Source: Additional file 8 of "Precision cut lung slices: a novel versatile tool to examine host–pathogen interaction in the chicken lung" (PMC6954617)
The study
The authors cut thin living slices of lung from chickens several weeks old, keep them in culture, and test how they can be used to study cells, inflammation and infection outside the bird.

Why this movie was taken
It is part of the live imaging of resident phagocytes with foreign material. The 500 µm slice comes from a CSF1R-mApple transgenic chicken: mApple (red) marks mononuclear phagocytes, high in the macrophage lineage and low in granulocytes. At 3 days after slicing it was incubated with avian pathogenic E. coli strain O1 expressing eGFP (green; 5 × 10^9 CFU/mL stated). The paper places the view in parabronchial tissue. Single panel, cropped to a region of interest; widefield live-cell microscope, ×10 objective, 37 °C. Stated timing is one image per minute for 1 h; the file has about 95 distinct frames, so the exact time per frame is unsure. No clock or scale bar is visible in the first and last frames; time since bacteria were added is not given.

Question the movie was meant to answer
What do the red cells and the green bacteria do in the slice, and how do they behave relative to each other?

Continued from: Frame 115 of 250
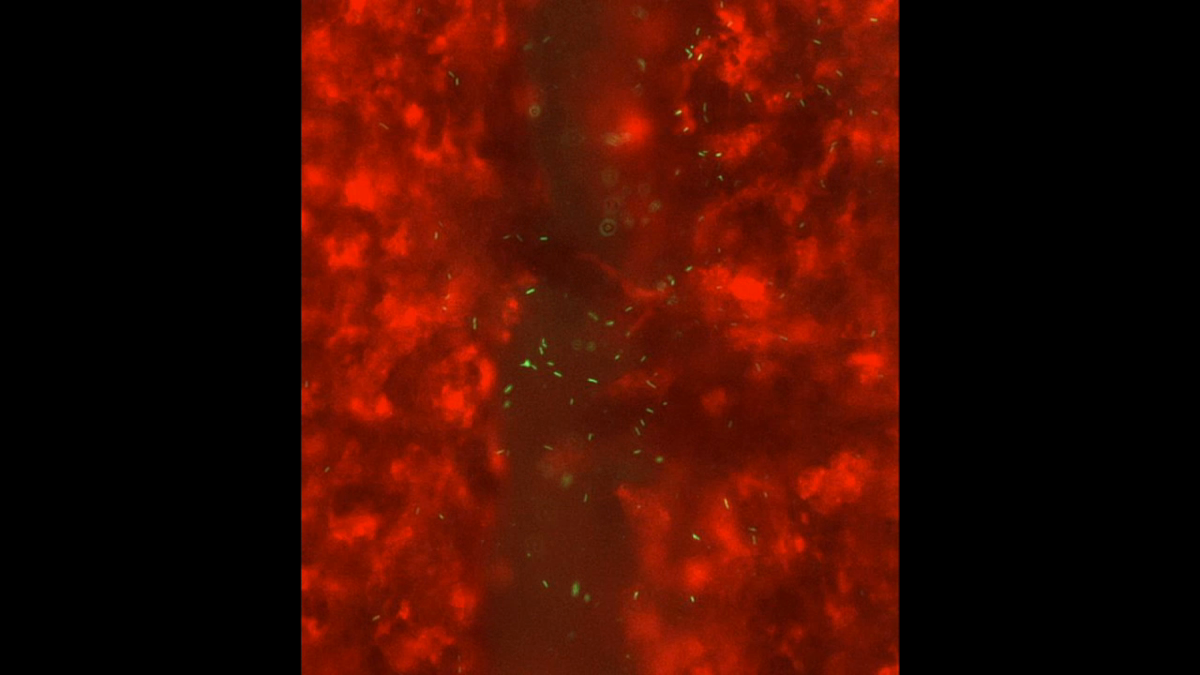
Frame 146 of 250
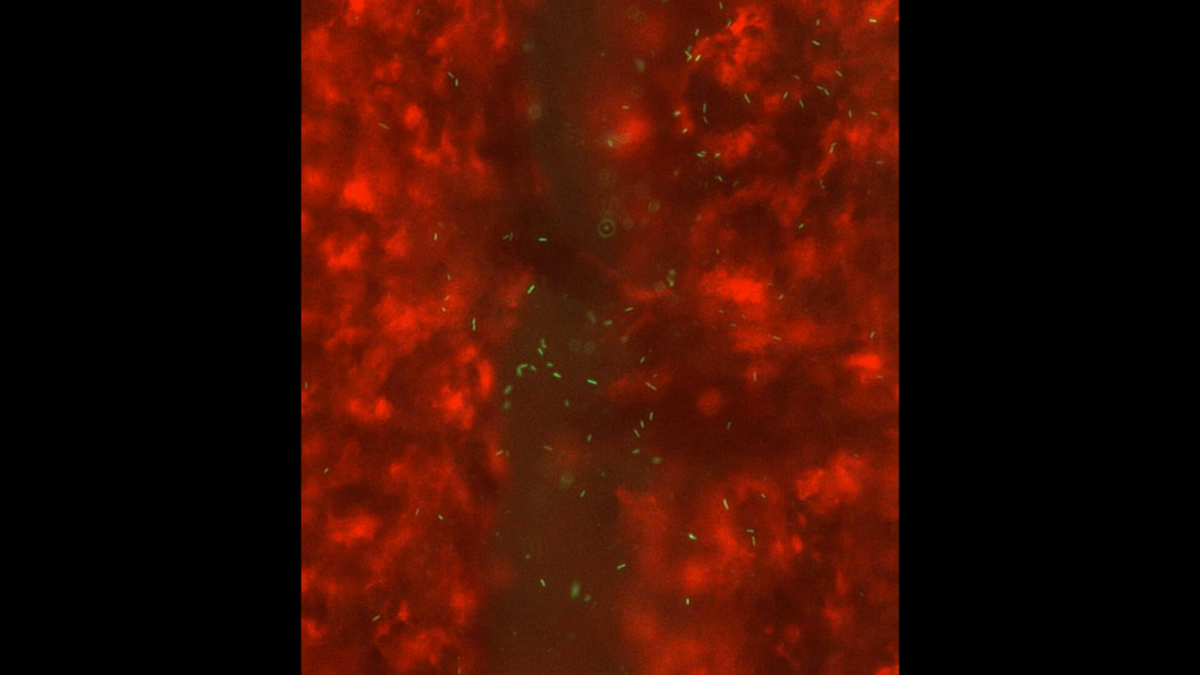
A phagocyte that had overlapped a bacterium now moves off and leaves it behind, which argues against uptake in that case. The cell the arrowhead had marked spreads into a long arc, then draws its bright body deeper into the tissue. The rod that had lain across it turns but keeps its site, and ends at the cell's edge on darker ground. It was therefore probably attached to tissue above or below the cell rather than held in a phagosome, which would have travelled with its host.

On the opposite margin, the loose group of rods draws into a compact, nearly round knot, then opens abruptly into a curved row with a separate rod beside it. The curve could trace the edge of an unseen rounded cell, possibly a mApple-low heterophil, but reversible adhesion, or one rod turning end-on among the others, could produce the same shapes.

The phagocyte beside the pivoting rod loses its compact outline and becomes diffuse, by spreading thin or leaving focus. The rod swings back and forth yet stays outside, further evidence that it is tethered independently of that cell's shape. The branched cell's long process is fainter but can still be traced to its tip, so withdrawal is not shown. Most other rods keep their places, and no phagocyte clearly engulfs one.

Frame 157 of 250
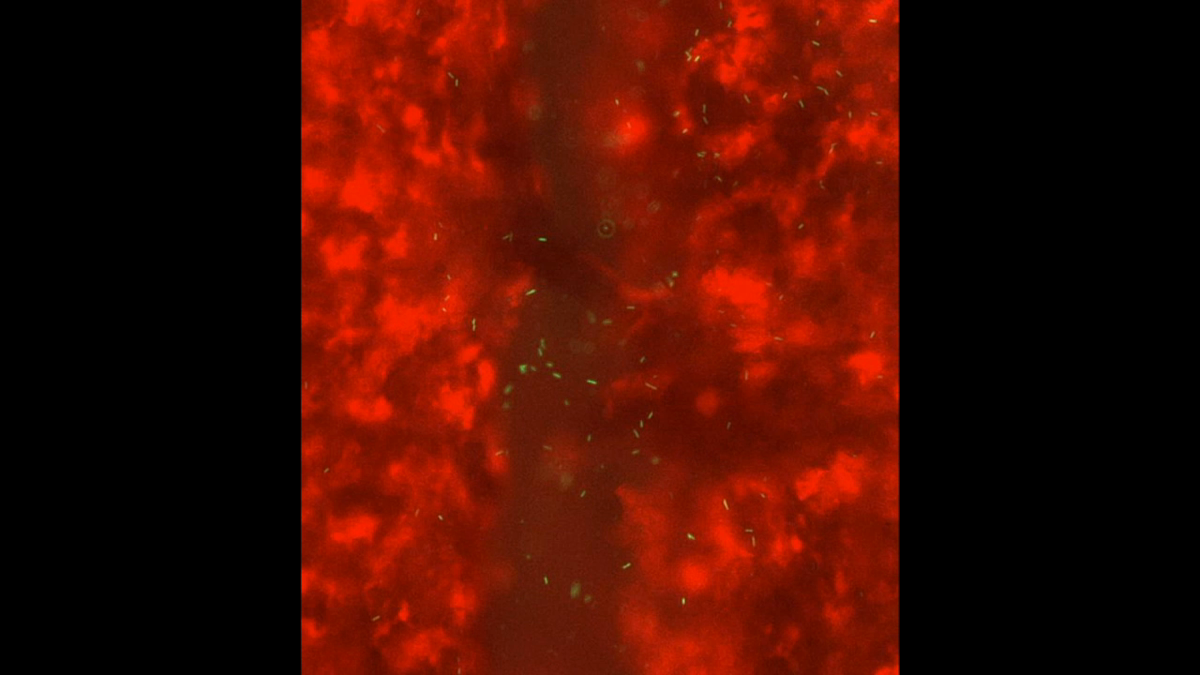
The bacteria keep pivoting on loose tethers, while the phagocytes show only modest reshaping. The curved row of rods near the opposite margin collapses in one quick step into a compact clump, then becomes more ragged, while the rods around it hardly move. That local gathering argues against bulk flow as its cause. It fits reversible adhesion, handling by an unlabelled cell, or a rod tilting on end; the brief curve is therefore weak evidence for an unseen cell's edge.

The rod beside the phagocyte on that margin holds its angle at first, then swings to lie more nearly across the channel without leaving its place. Farther down the channel, a rod turns upright and then swings back with no mApple-bright cell visibly handling it, so flagellar motion or fluid could drive such turns.

Deeper in the tissue, the phagocyte that had overlapped a rod draws a little farther off, and the rod now stands clear of it at the same site. The phagocyte beside the pivoting rod regains a somewhat clearer outline, and one lower in the channel gains a short downward limb, probably renewed probing. The brightening across the tissue exaggerates both. The branched cell keeps its process extended, and no engulfment is clear.

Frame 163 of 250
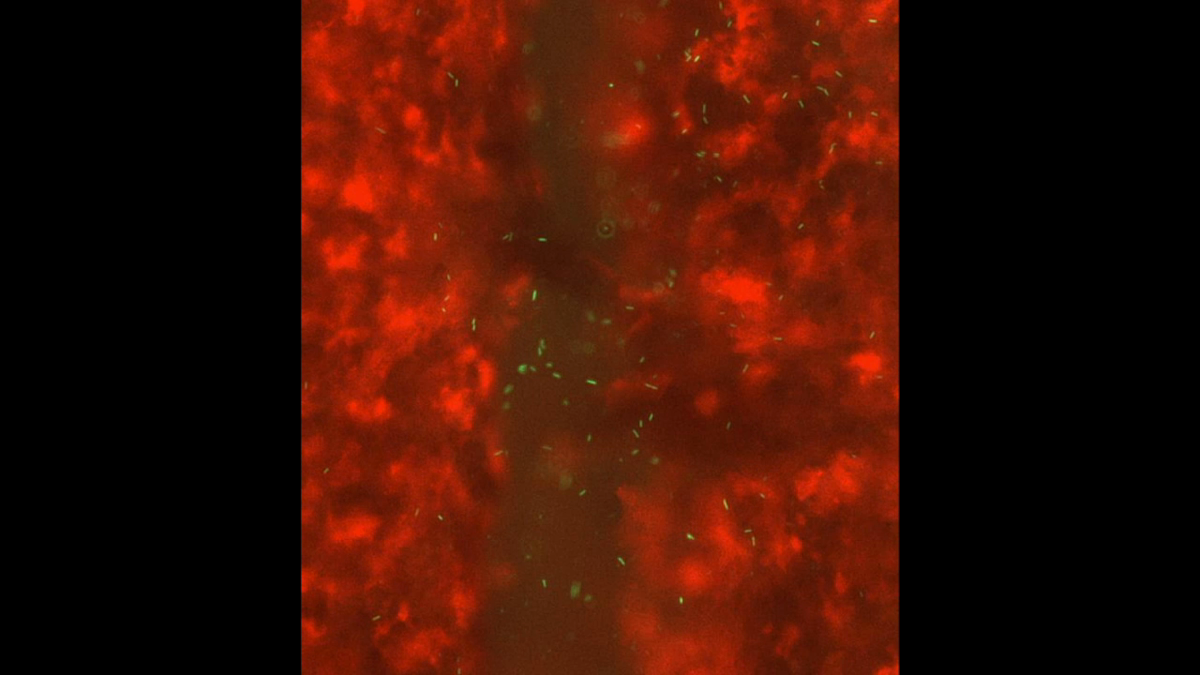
The tethered bacteria keep turning in place while the phagocytes change little. The rod beside the phagocyte on the opposite margin swings in one step from lying across the channel to lying nearly along it, still at the cell's edge. The cell makes no matching movement, which again fits a pivoting tether rather than pulling or wrapping. A rod far down the channel turns by roughly a right angle, and one within the phagocyte-rich tissue tilts, while most neighbours keep their angles. Such uneven turning argues against slice drift or uniform flow; flagellar torque, local fluid movement or unlabelled cells remain possible.

The ragged bacterial clump rounds up again without a visible mApple-bright cell around it. In the upper channel, a rod vanishes and a compact eGFP spot appears about two body lengths farther up, probably the same bacterium moved and turned end-on.

The branched cell's process looks fainter, but mApple dims tissue-wide, so withdrawal is not established. No engulfment is visible.

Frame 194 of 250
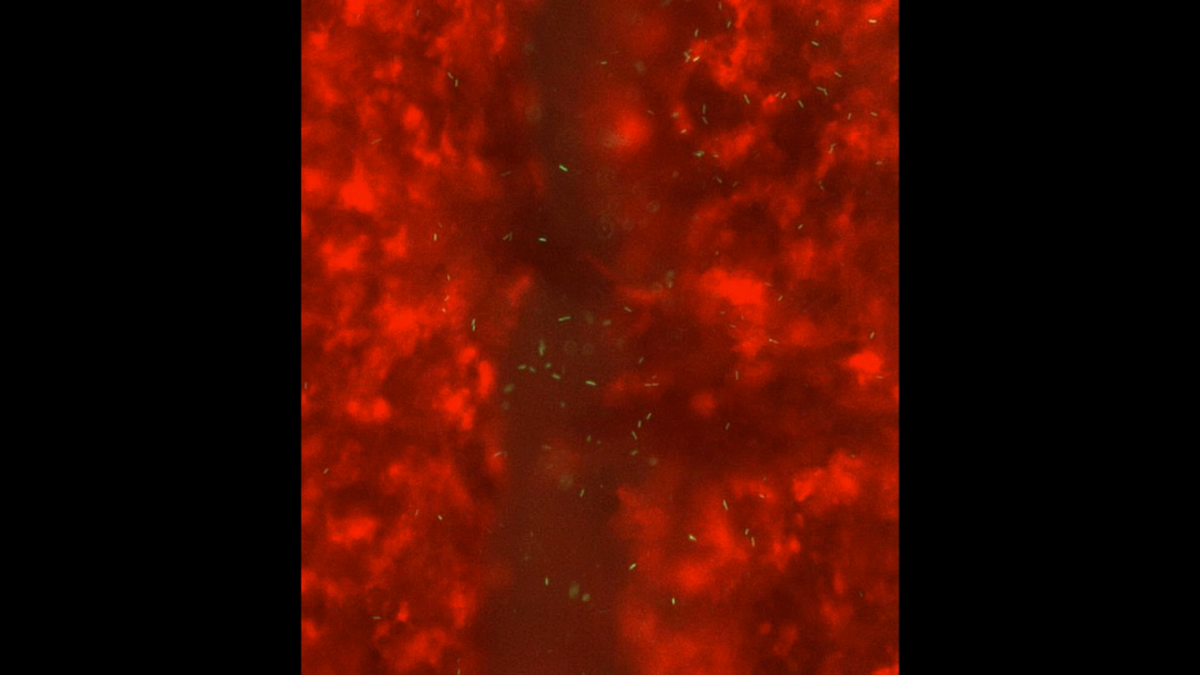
A bacterium that had been pivoting at a phagocyte's edge on the opposite margin breaks free, so long contact ended in escape rather than uptake. It moves up the channel by about three of its own lengths per exposure, touches a stationary rod on the way, then slows, ending about twelve lengths from its tether. Most neighbours stay put, which argues against slice drift or uniform flow. Net travel is far slower than free *E. coli* swimming, so a weak local current, surface-hindered motility or carriage by an unlabelled cell are likelier.

The clump below loosens late: one unusually long rod swings out of it, lies beside the neighbouring pair and then sits higher, while the two rods left behind keep their places. Much of the clump's gathering and opening may therefore have been this one loosely held rod turning among anchored ones, with no unseen cell needed.

The phagocyte left behind narrows into a slanted spindle without following the rod. Another phagocyte at the upper channel margin becomes rounder, and the eGFP streak over it is a rod in transit: it slides to the cell's far edge and then appears beyond it, so it was passing above or below the cell and was not engulfed.

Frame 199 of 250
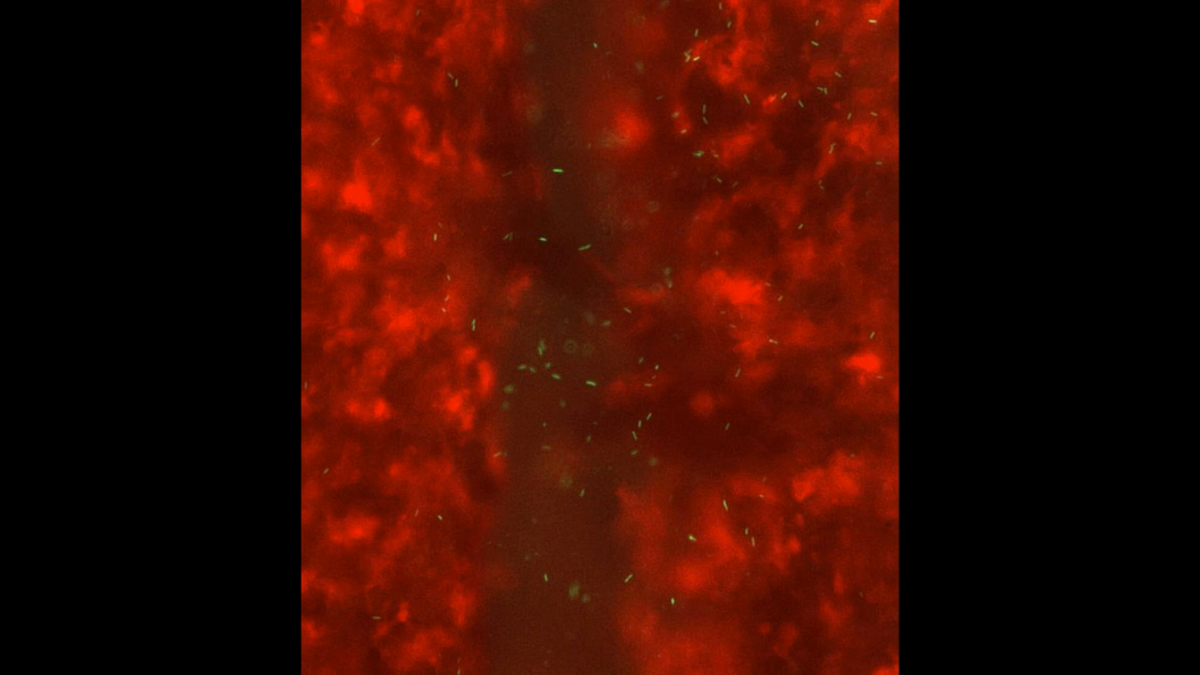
A second bacterium now appears to follow the first up the channel, while the phagocytes hardly change. The long rod that I suggested had left the loose clump disappears from its site, and in the same step a rod of the same unusual length appears five or six of its own lengths farther up. It is probably the same bacterium, although a new arrival into focus could look alike. The earlier escapee no longer travels: it turns and shifts by less than a body length, so it may have caught on the surface again.

Two rods moving the same way in turn make a weak local current more plausible, though hindered swimming and carriage by an unlabelled cell still fit. Nearby rods keep their places, and a few elsewhere only pivot or shift, so attachment strength probably decides which bacteria move. The spindle phagocyte stays in place, and no mApple-bright cell visibly pursues or engulfs either traveller.

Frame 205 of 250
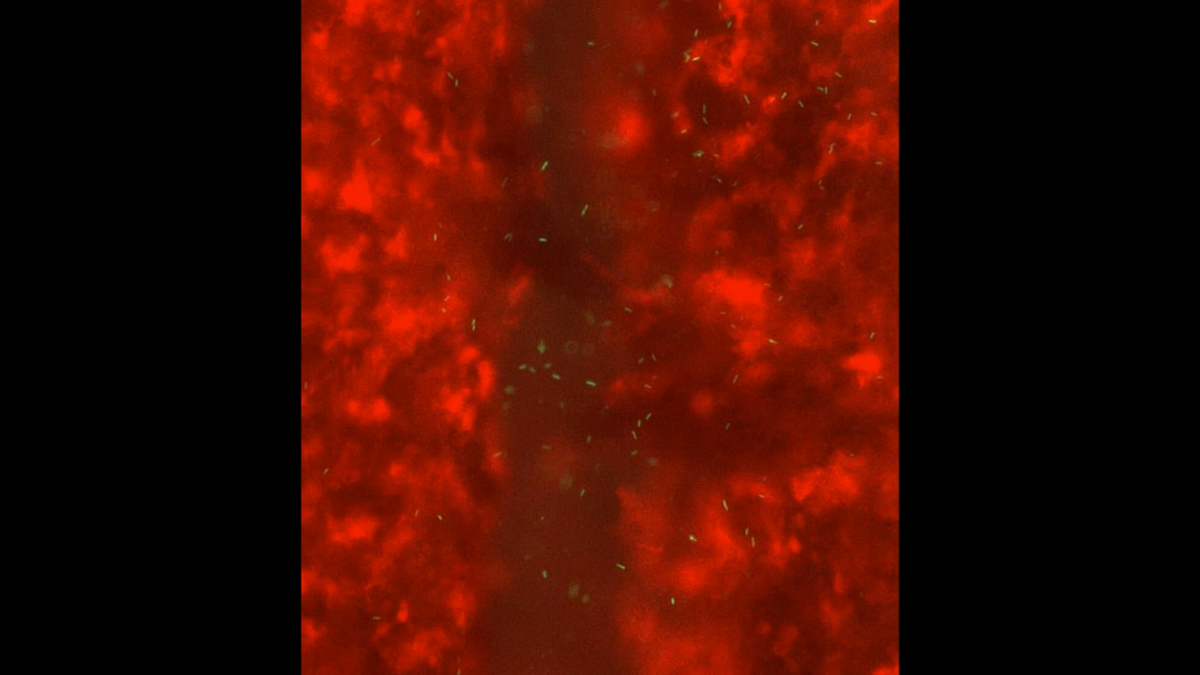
The two travelling bacteria now move differently, so any shared current is uneven or acts on rods held to different degrees. The rod that I took to have followed from the loose clump advances about three of its own lengths up the channel and turns more upright; its middle is now slightly pinched, as in an *E. coli* close to dividing. The earlier escapee tilts and shifts only about one body length, mostly sideways toward the channel margin. A weak current with brief catching and release, or surface-hindered swimming, could produce this; carriage by an unlabelled cell remains possible.

The rod lying between their paths stays put, as do most others, so attachment still seems to decide which bacteria move. A dim rod at the margin and another in the lower channel pivot nearly in place.

The phagocytes barely change: the branched cell keeps its process extended, its edge clearer partly because mApple brightens tissue-wide. None visibly pursues or engulfs either traveller.

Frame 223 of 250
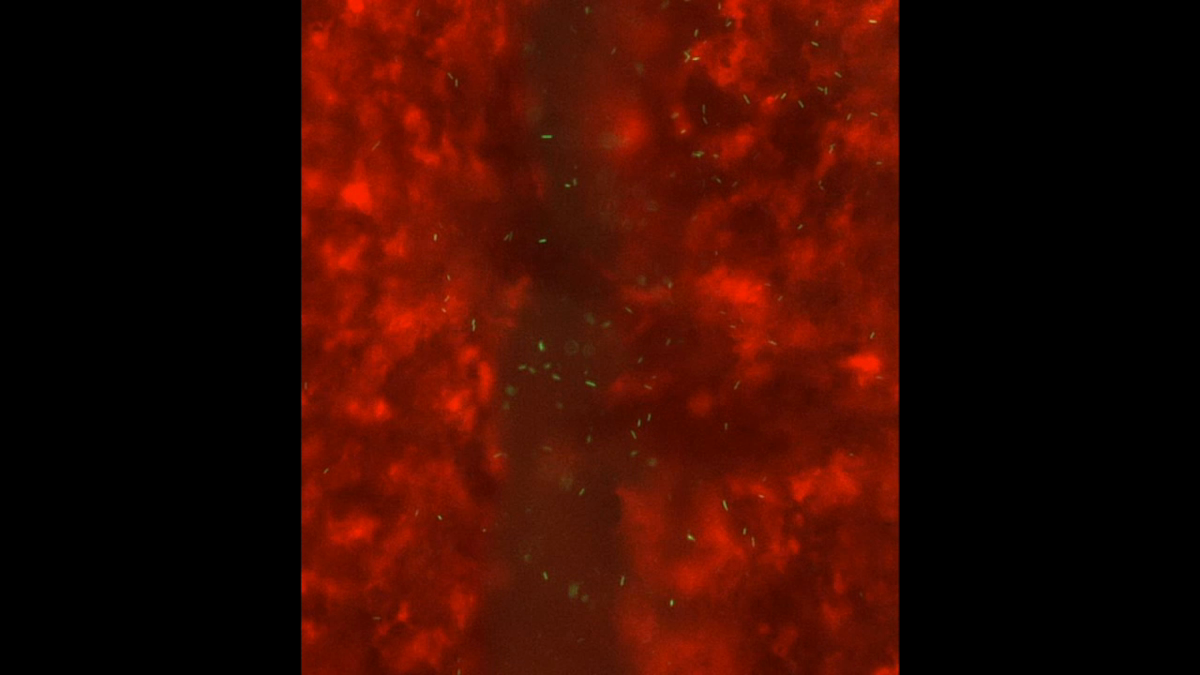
An *E. coli* divides as it drifts up the channel, so the bacteria are growing in the slice while the phagocytes leave this one alone. The follower, one long pinched rod at the start, separates early in the interval into two pieces, each about half its length. They stay close together but turn independently, one briefly end-on. Two full-length rods meeting would not give two half-length pieces, so division is the likeliest reading.

The first escapee and this pair each advance about 30% less than three parent lengths up the channel, in small steps spread through the interval. The escapee also turns from oblique to nearly upright, back to oblique, then across the channel. A weak shared current combined with tumbling or brief catching would produce this, though surface-hindered swimming still fits. The rod just below them stays put, so attachment still decides which bacteria move, and a rod in the lower channel turns upright while shifting slightly down, so any flow is local.

The branched phagocyte's diagonal process grows fainter and its outer half can no longer be traced, while the inner part and the body remain. This may be partial withdrawal, though mApple dims tissue-wide and focus is softening. No phagocyte visibly captures a traveller.

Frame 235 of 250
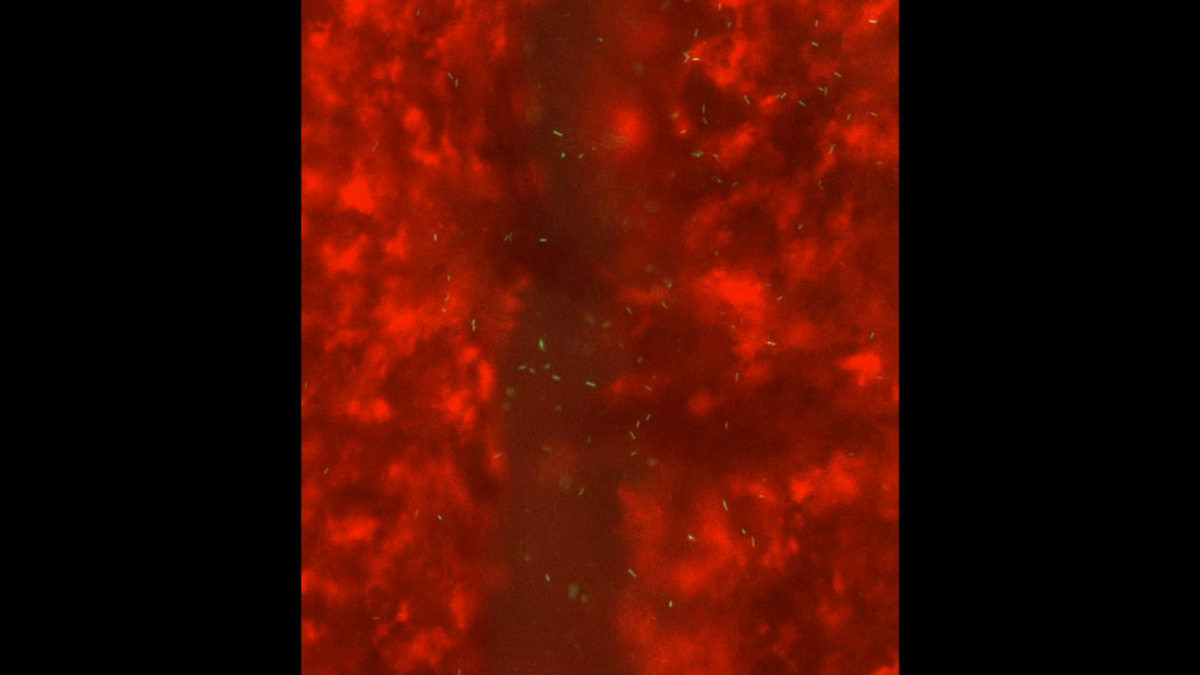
The two daughter bacteria in the upper channel now behave as separate cells. They move about two parent lengths farther up in two steps, and the gap between them roughly doubles, each turning on its own, as freed sisters in fluid would. The first escapee makes little upward progress: it swings from lying across the channel to steeply oblique, then part-way back, shifting about one body length sideways. Such unequal travel fits a weak current with intermittent catching, or surface-hindered swimming.

The rod below them and most others hold position. In the lower channel, the upright rod tilts and shifts toward the margin, reversing part of its earlier movement, as a loose tether would allow.

Phagocytes barely reshape or pursue bacteria, and none clearly engulfs one. The branched cell still shows the faint inner part of its diagonal process, little changed as mApple brightens.

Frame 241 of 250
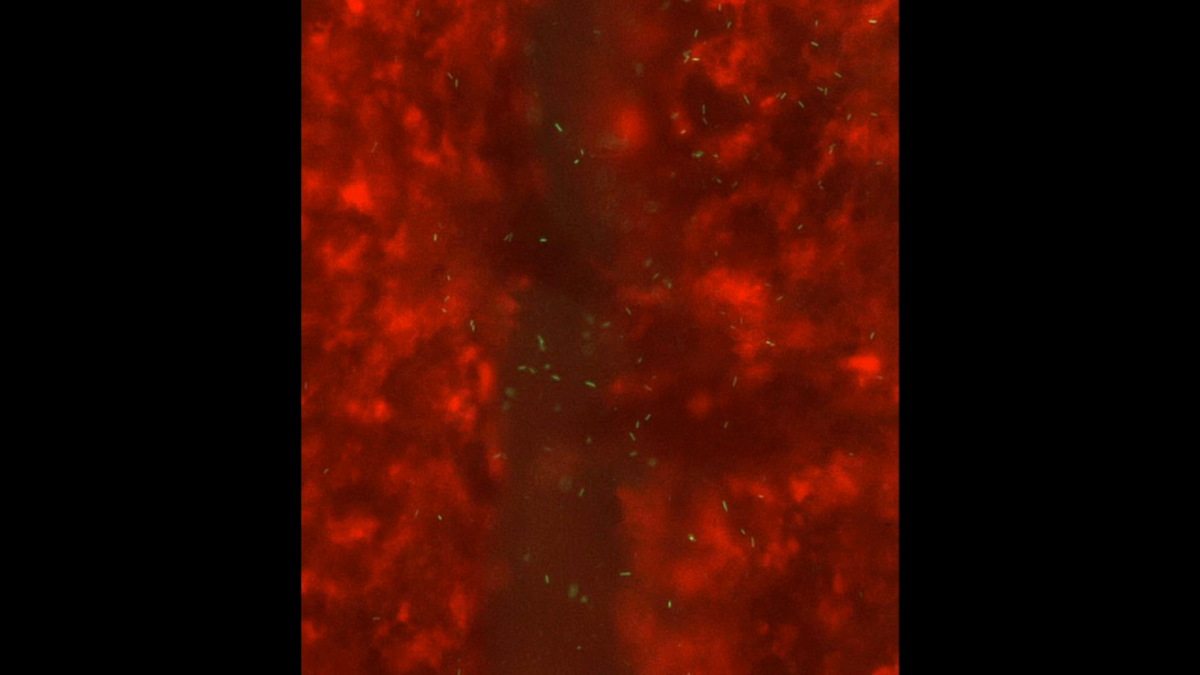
Bacteria shift and pivot again while the phagocytes hold their shapes. The two daughters in the upper channel come back to about two-thirds of their spacing, mainly because the lower-lying one moves across by roughly two of its own short lengths. Sisters no longer joined can drift together as easily as apart, so this does not weaken the case for division. The first escapee above them turns steeply along the channel and advances less than a body length, so any shared current is weak or intermittent.

In mid-channel, a compact bright body becomes a longer, bent pair. Two rods had lain end to end at this site for most of the film, so the pair has probably tilted or slid back into view rather than newly divided. A lower-channel rod near the margin swings to lie across it, consistent with a loose tether. Beside the branched cell, one or two dim bacteria change place, probably small moves or shifts of focus among rods clustered there.

Most others stay put. mApple dims tissue-wide, so fainter processes do not show withdrawal, and no engulfment is visible.

